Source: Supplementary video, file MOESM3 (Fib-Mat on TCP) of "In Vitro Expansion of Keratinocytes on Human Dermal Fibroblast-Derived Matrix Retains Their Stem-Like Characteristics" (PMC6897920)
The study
The authors let adult human dermal fibroblasts deposit extracellular matrix under macromolecular crowding (Ficoll), remove the fibroblasts with phospholipase A2 and DNase, and use the remaining cell-free matrix (Fib-Mat) as a substrate for primary human neonatal keratinocytes in defined serum-free medium. They compare it with collagen I and with uncoated surfaces.

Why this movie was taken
It is one of six time-lapse films, covering Fib-Mat, collagen I or no coating, each on tissue culture plastic (TCP) or etched glass. Here keratinocytes are on Fib-Mat over TCP. They were seeded and left overnight to adhere before filming. Single panel, greyscale transmitted light (phase contrast in appearance), no fluorescent marker, 10x objective. Images every 15 min; the printed clock (read as h:min) runs from 00:00 to 44:00. No scale bar is visible, and the fibroblast donor for this film is not stated.

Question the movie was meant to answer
How do keratinocytes on this substrate move and arrange themselves relative to each other over about two days, and does their motility or size change with time?

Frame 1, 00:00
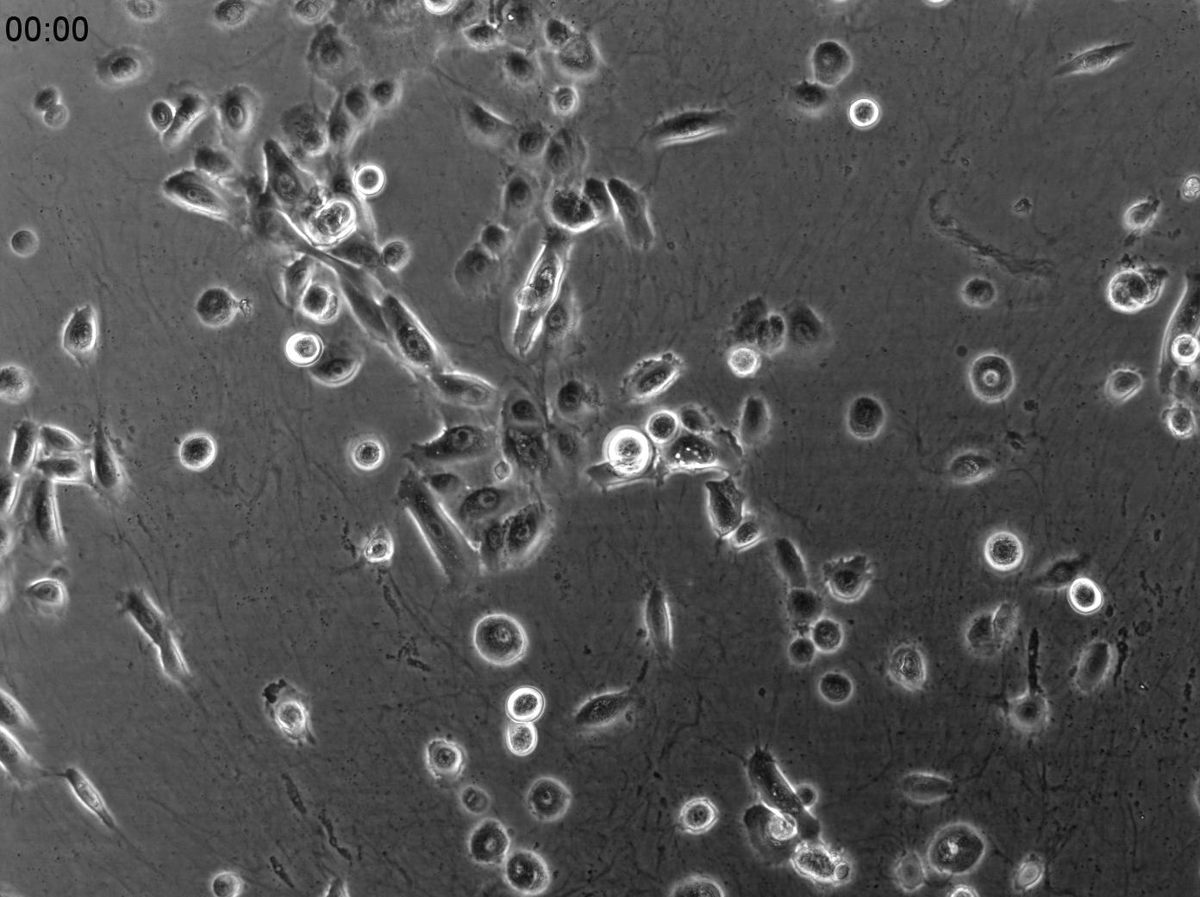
Human keratinocytes, the cells that build the epidermis, are settling here on a fibrous matrix that dermal fibroblasts made and were then stripped from. Keratinocytes generally grip collagen, fibronectin and laminin through integrins, push out actin-driven lamellipodia, and pull on their substrate with actomyosin; cadherins and desmosomes join neighbours, though the low calcium typical of serum-free keratinocyte media keeps those junctions weak. In skin, this machinery lets them crawl over a wound bed and re-form a sheet. The film asks whether this dermal-type matrix keeps them moving singly or lets them gather into colonies, and whether speed and size change over two days.

After a night of adhesion, the population is uneven. Some cells are well spread, with flat margins and visible nuclei and nucleoli, while others remain round and phase-bright, so they are weakly attached, dividing or dying; one frame cannot separate these. Many cells sit alone, but others touch in loose chains and small patches with wide bare gaps, and no continuous sheet exists. Fine strands across the open ground are probably matrix fibres, and the spindle-shaped cells may be stretched along them, although a leftover fibroblast cannot be excluded by shape alone. Darker ragged streaks could be fibroblast remnants or clumped matrix.

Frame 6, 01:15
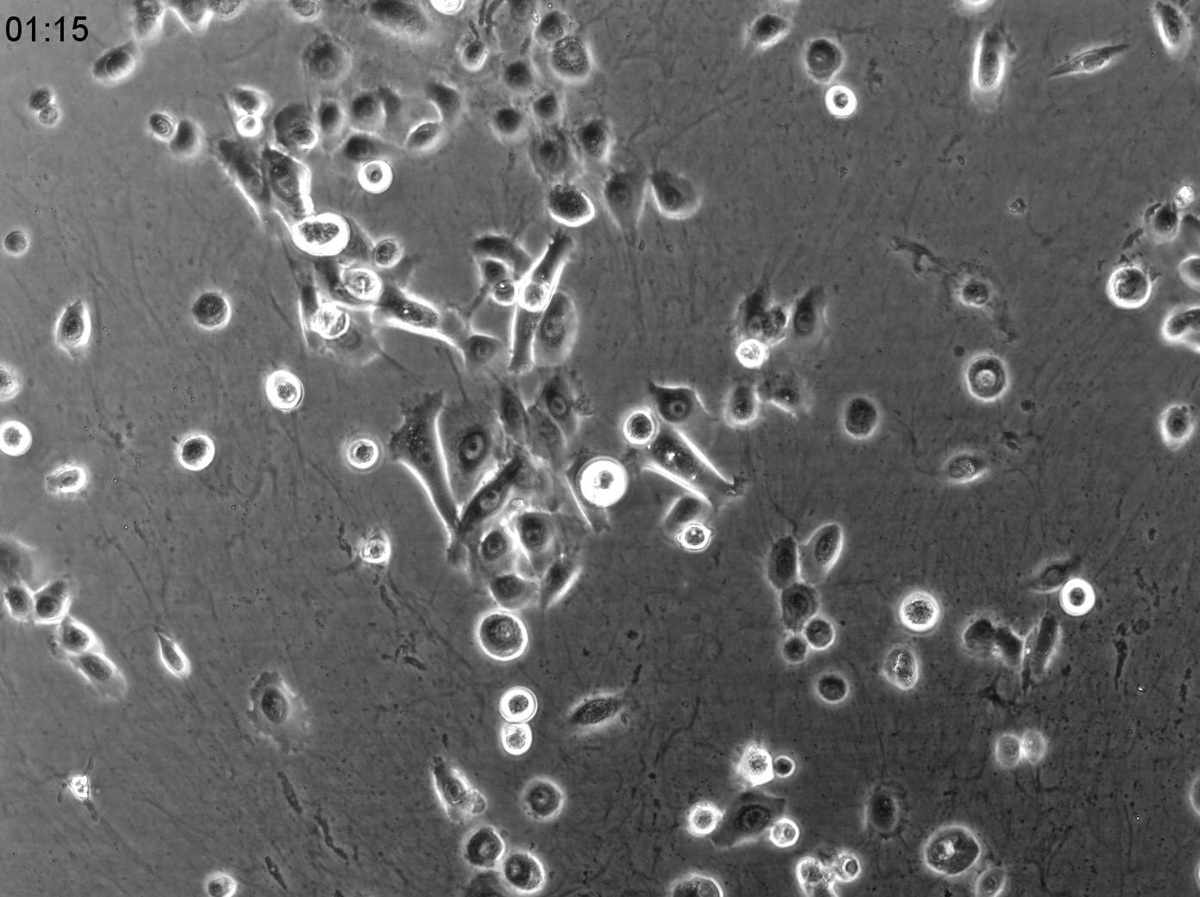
The spread keratinocytes are already crawling fast, exchanging neighbours rather than moving as a fixed sheet. The elongated group at the left edge loosens and re-forms as a chain more than a cell length away. In the centre, a gap opens by 00:30 between the diagonal chain and the patch below, whose cells shuffle and stretch. Lamellipodial protrusion with actomyosin pulling probably drives this, and quick partner exchange fits weak low-calcium junctions.

The rounded cells now begin to separate by fate. One at lower left flattens by 00:30, showing continuing attachment. One at lower right rounds up by 00:30, becomes a doublet by 01:00, then two flatter cells: a division. A nearby spindle cell abruptly collapses into a small spiky body between 00:30 and 00:45, perhaps dying. Many other round cells barely move.

A dark streak at upper right shifts by about a cell width within 15 min and bunches over a round, stationary cell, then holds still, so part of it is loose material. No crawler touches it before or after the jump; recoil of a strained strand, a pull from the rounded cell or a brief pass by a crawler could each explain it.

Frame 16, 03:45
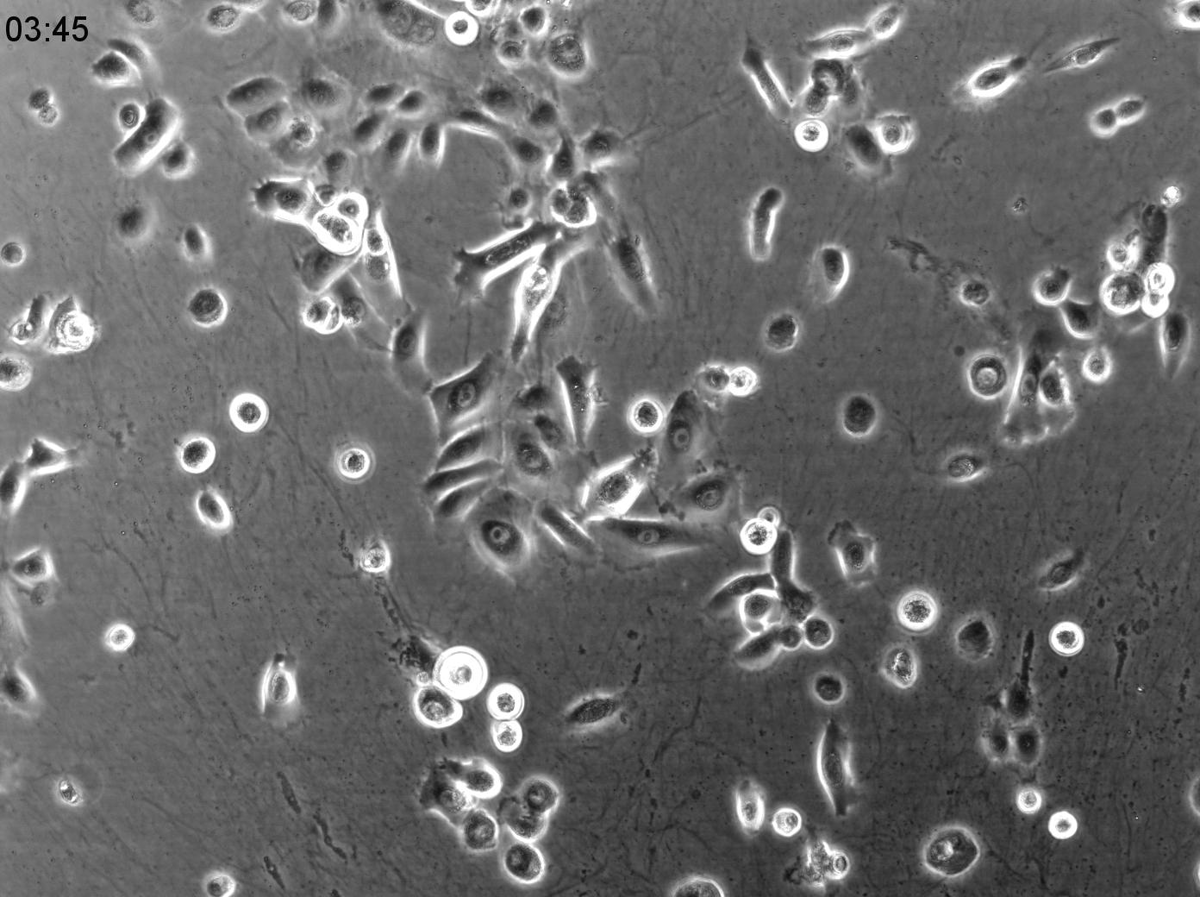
The keratinocytes now behave as two populations: crawlers that keep rebuilding their contacts, and cells that hardly move. Crawlers string out from the central patch and link to the cluster on its right by 01:45–02:00. That link is lost by 02:30, another chain forms by 03:00, and it has opened again by 03:45. The patch then holds flat cells with clear nuclei and several crescent-shaped cells stacked side by side. Contact therefore does not stop migration here, probably because lamellipodial traction outpaces junction strengthening.

The large bright round cell beside the patch travels several of its own diameters after 02:00 without flattening, always touching other cells and mostly spread ones, so neighbours are probably carrying it. A second round cell next to its path shifts too.

Many other round cells, a granular spindle and the round doublet beside it stay in place. The doublet's persistence argues against a division in progress; these cells may be dead, poorly attached or differentiating. No general size change is evident.

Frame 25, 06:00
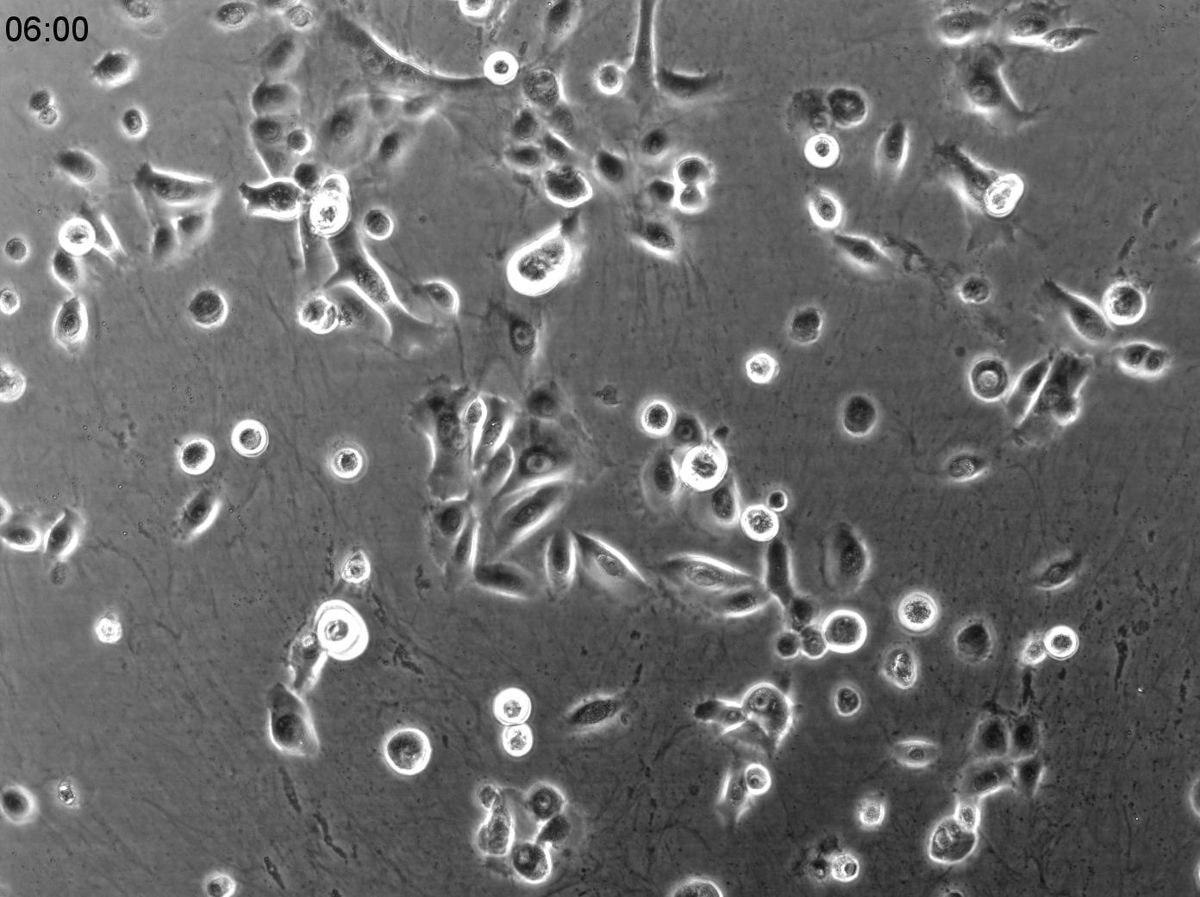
The crawling keratinocytes keep breaking contacts and making new ones, so the central patch has not matured into a stable colony. Small cells leave its lower edge by 04:30, and a lower group is split off at 05:00. By 06:00 elongated cells again bridge the patch to the right-hand cluster, while its link to the diagonal chain has opened. Some groups do gain members: the pair by the dark streak at lower right becomes four touching cells by 06:00. Crawlers arrive there, one of them probably a daughter of a round cell that splits just below the pair at 04:00–04:15 and spreads by 04:45.

The large bright round cell drifts slowly, then jumps left between 05:30 and 06:00 attached to an elongated crawler, strengthening the passenger reading. The nearby doublet and granular spindle stay fixed, so the medium is not simply sweeping cells along.

A spindle cell in the right-hand cluster progressively rounds up by 05:15 and stays round without dividing. Mitotic arrest, slow detachment or death remain possible. Overall, crawling has not visibly slowed.

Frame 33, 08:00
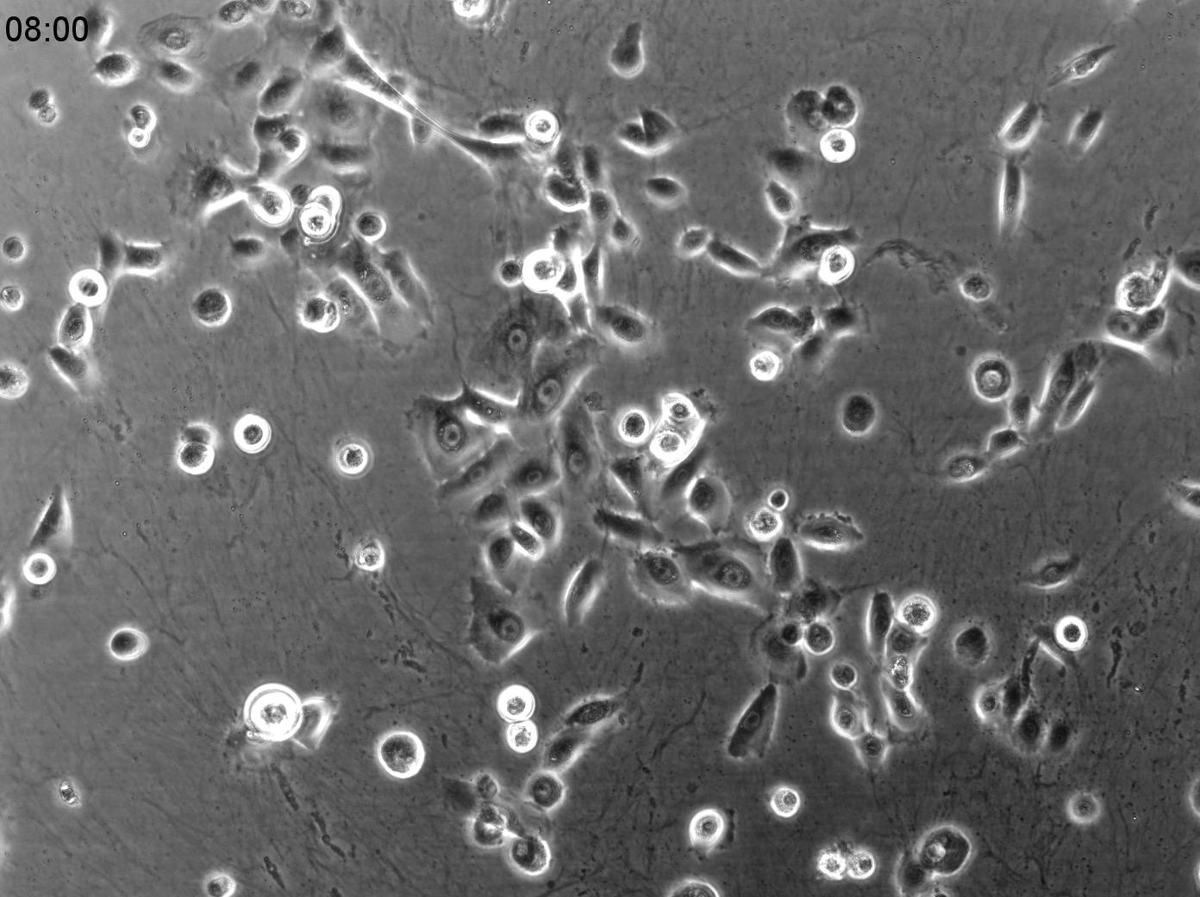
The crawling keratinocytes keep swapping partners, but more of them now meet in one loose network. The bridge from the central patch to the cluster below and to its right breaks by 06:45, then elongated cells re-form it by 07:45. At 08:00 it contains broad, flat cells, and the patch also reaches the group above. Its stacked crescents have partly given way to polygonal cells with clear nuclei, suggesting more spreading; whether this lasts is open.

Round cells there show two outcomes. One beside the lower-right cluster becomes a doublet by 06:15 and two spreading cells by 06:45, a probable division that would supply new crawlers. Another, atop the right-hand cluster, elongates with a ragged leading margin at 06:15, then rounds again by 07:15, so rounding can be reversible de-adhesion rather than death.

At the upper margin, a broad flat body in which two or three nuclei can be seen narrows from 06:15 into taut, bright-edged strands, probably by contraction between distant anchors. It could be one multinucleate cell or several tightly joined ones.

The large bright round cell advances another cell length or more with its attached crawler, while the doublet and granular spindle remain fixed. Motility has not visibly slowed.

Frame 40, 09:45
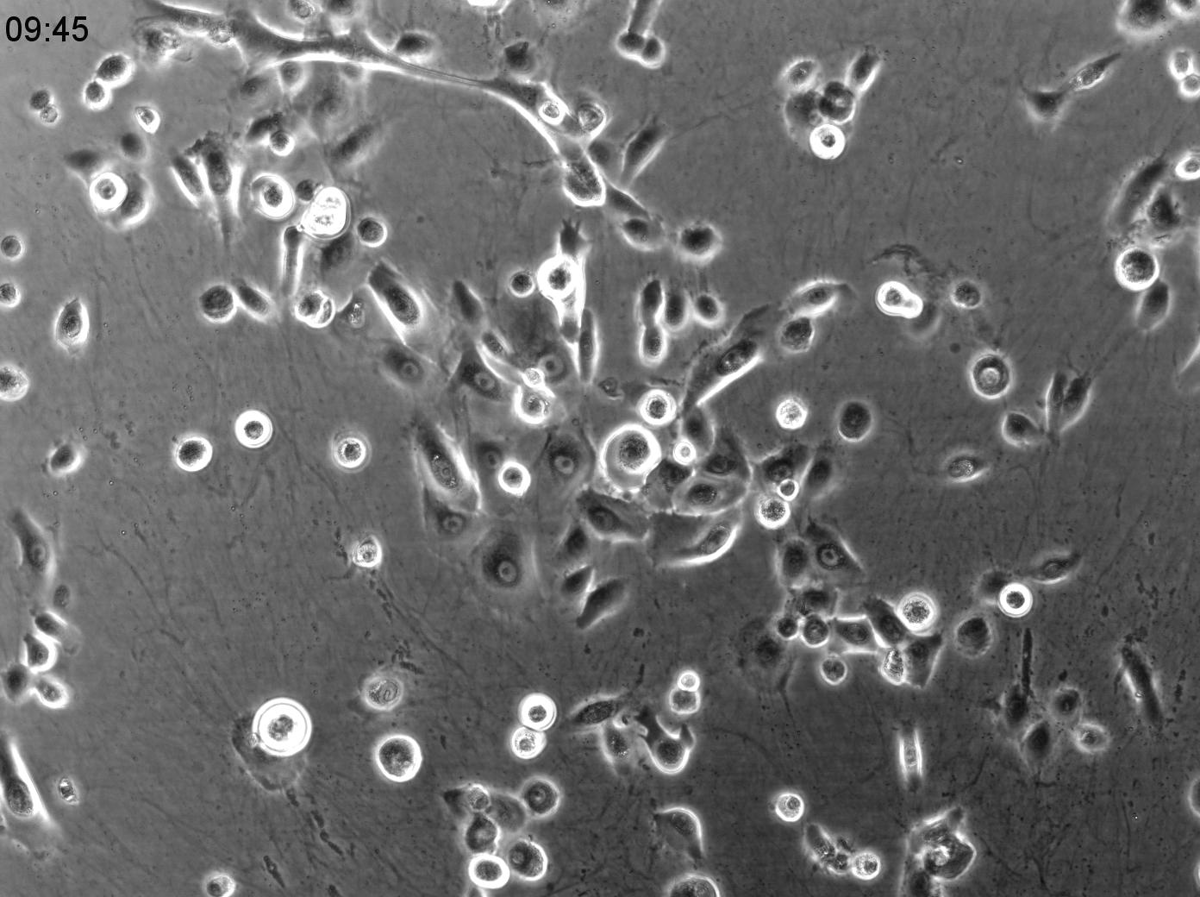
Proliferation now clearly adds to the crawling population. At the lower edge of the central patch, a stretched keratinocyte rounds at 08:30, is a doublet by 09:00, and its two daughters are elongated by 09:15 and flat by 09:45. A round cell above and to the right of the patch follows the same course, splitting by 09:15, and another below the patch becomes a doublet at 09:45. Mitotic cells typically dismantle focal adhesions and stiffen their cortex; the daughters' quick respreading suggests they readily grip this matrix.

The large bright round cell nearly stops after its attached crawler rounds, lets go at 08:15 and moves off to flatten nearby. A ragged, spread margin stays beneath it without moving it, so what carries a passenger is probably a crawling neighbour rather than contact as such.

The strands drawn from the broad, multinucleate-looking body at the upper margin lengthen into a long, thin, curved cable, probably under actomyosin tension and held by contacts that outlast most others here. A giant or fused keratinocyte, a tight cell row or a fibroblast-like contaminant remain possible. Elsewhere the patch keeps reshuffling, with no visible slowing or general enlargement.

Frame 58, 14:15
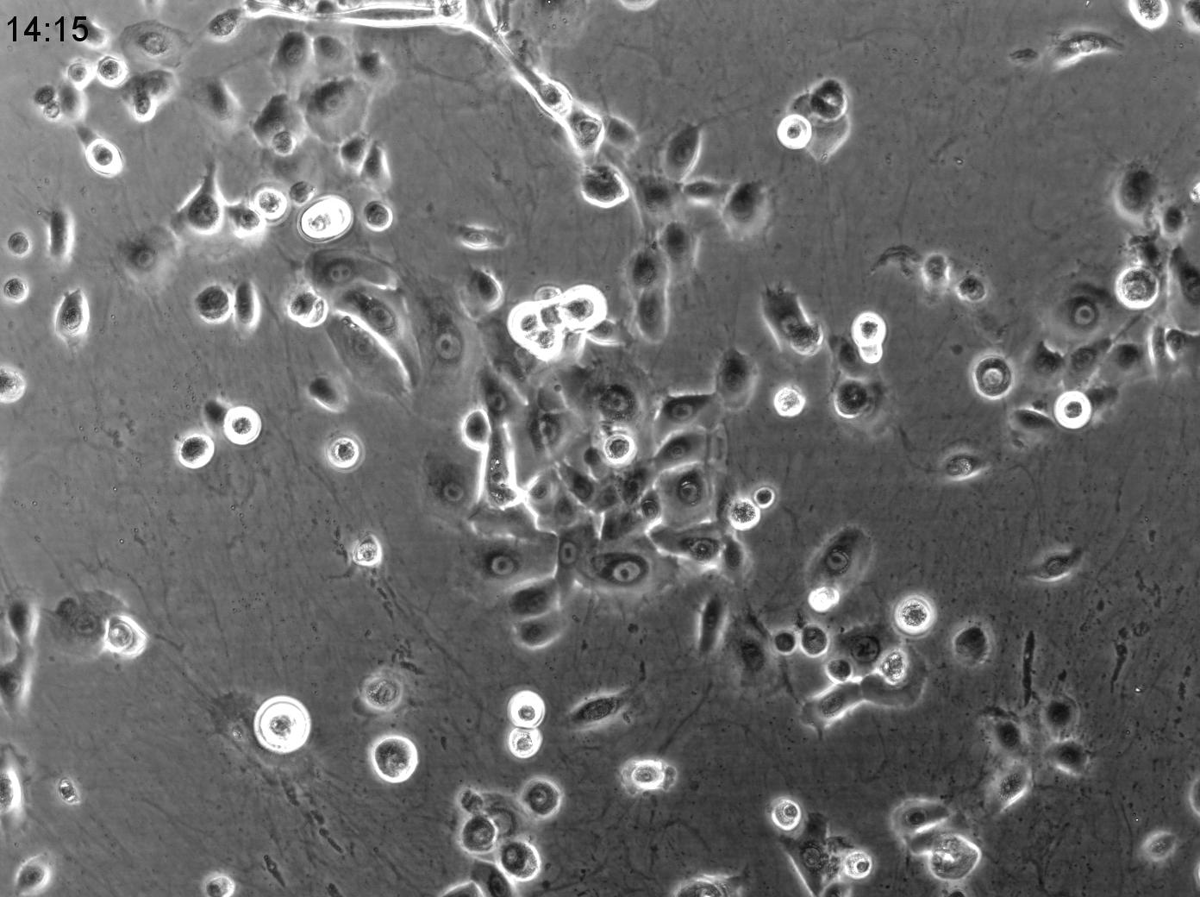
The crawling keratinocytes open the central patch and then close it again, leaving their most compact, epithelial-looking colony so far. By 12:00 a bare cleft separates its left and right halves; crawlers cross it by 12:45, and by 14:15 polygonal cells abut along straight borders, with broad flat cells at the lower edge. Cadherin contacts may be holding better now, but earlier patches dissolved, and links to the lower-right cluster have opened again, so this is not yet stable cohesion.

A bright round cell right of that cluster travels several cell lengths up into the growing right-hand group, staying round beside a darker crawler: a second probable passenger. The large round cell in the patch flattens without dividing: it is pear-shaped by 10:15 and a spread polygon by 10:30, so even a large rounded cell can re-adhere. Several round cells collect at the patch's upper edge.

The cable's upper part shifts away from the patch and straightens, consistent with tension. Crawling remains fast; some cells are broader, but many stay small.

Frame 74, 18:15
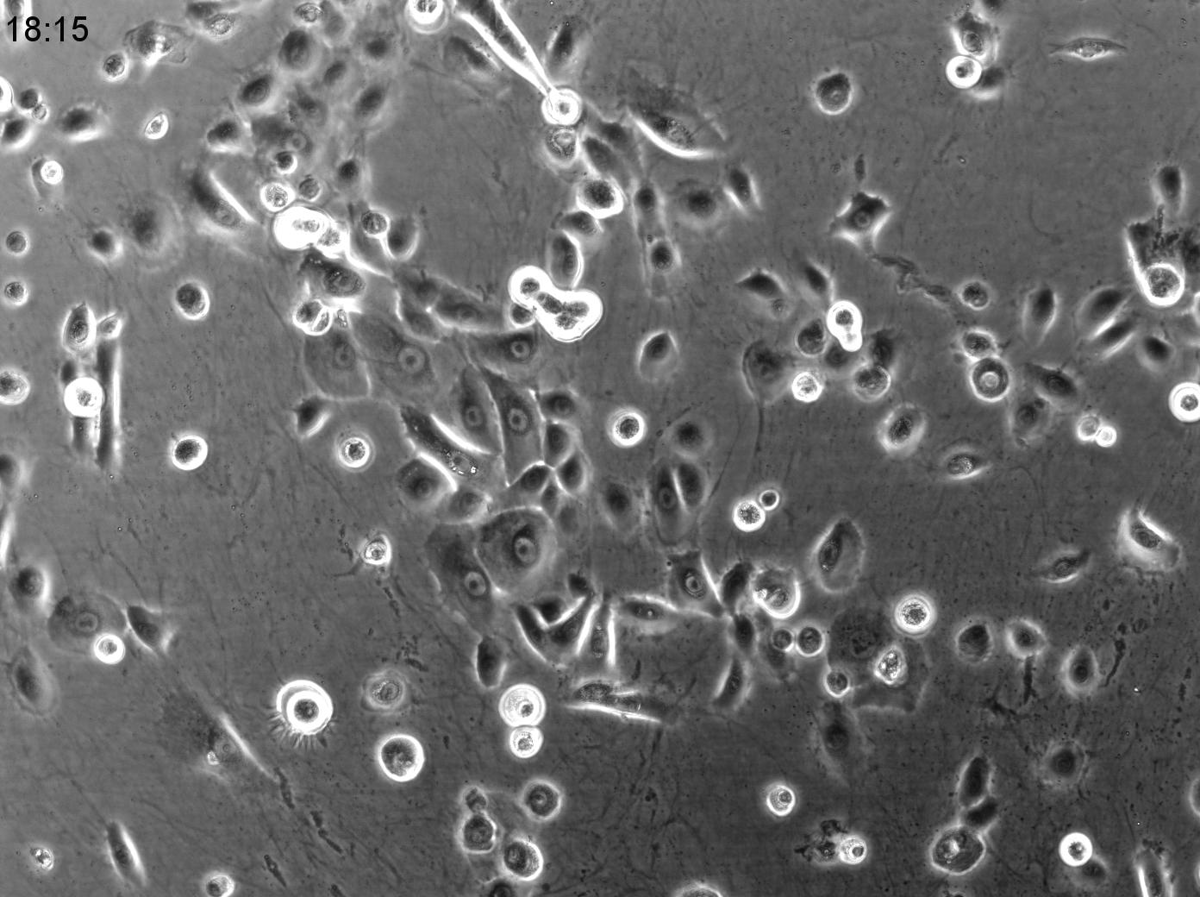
The compact colony does not last: its keratinocytes crawl apart into an elongated network, so the straight borders seen earlier were temporary contacts. Crawlers reach the lower-right cluster by 16:15 and join the upper-left group by 17:00. By 18:15 the former centre is largely open, between a column of broad flat cells and a lower chain of crescents. Probably, adhesion lets neighbours steer and pull one another but yields to traction.

A round cell once enclosed by the patch hardly moves and ends up alone on bare matrix, so contact alone does not carry round cells. Another, near the left edge, travels several cell lengths with elongated crawlers while its round neighbour stays, a third probable passenger.

Several cells are now broad, but spread area is reversible: one with bright perinuclear granules flattens from a narrow spindle by 15:00, broadens, then narrows again by 18:15. This suggests changing adhesion and contractility rather than growth. Crawling has not visibly slowed.

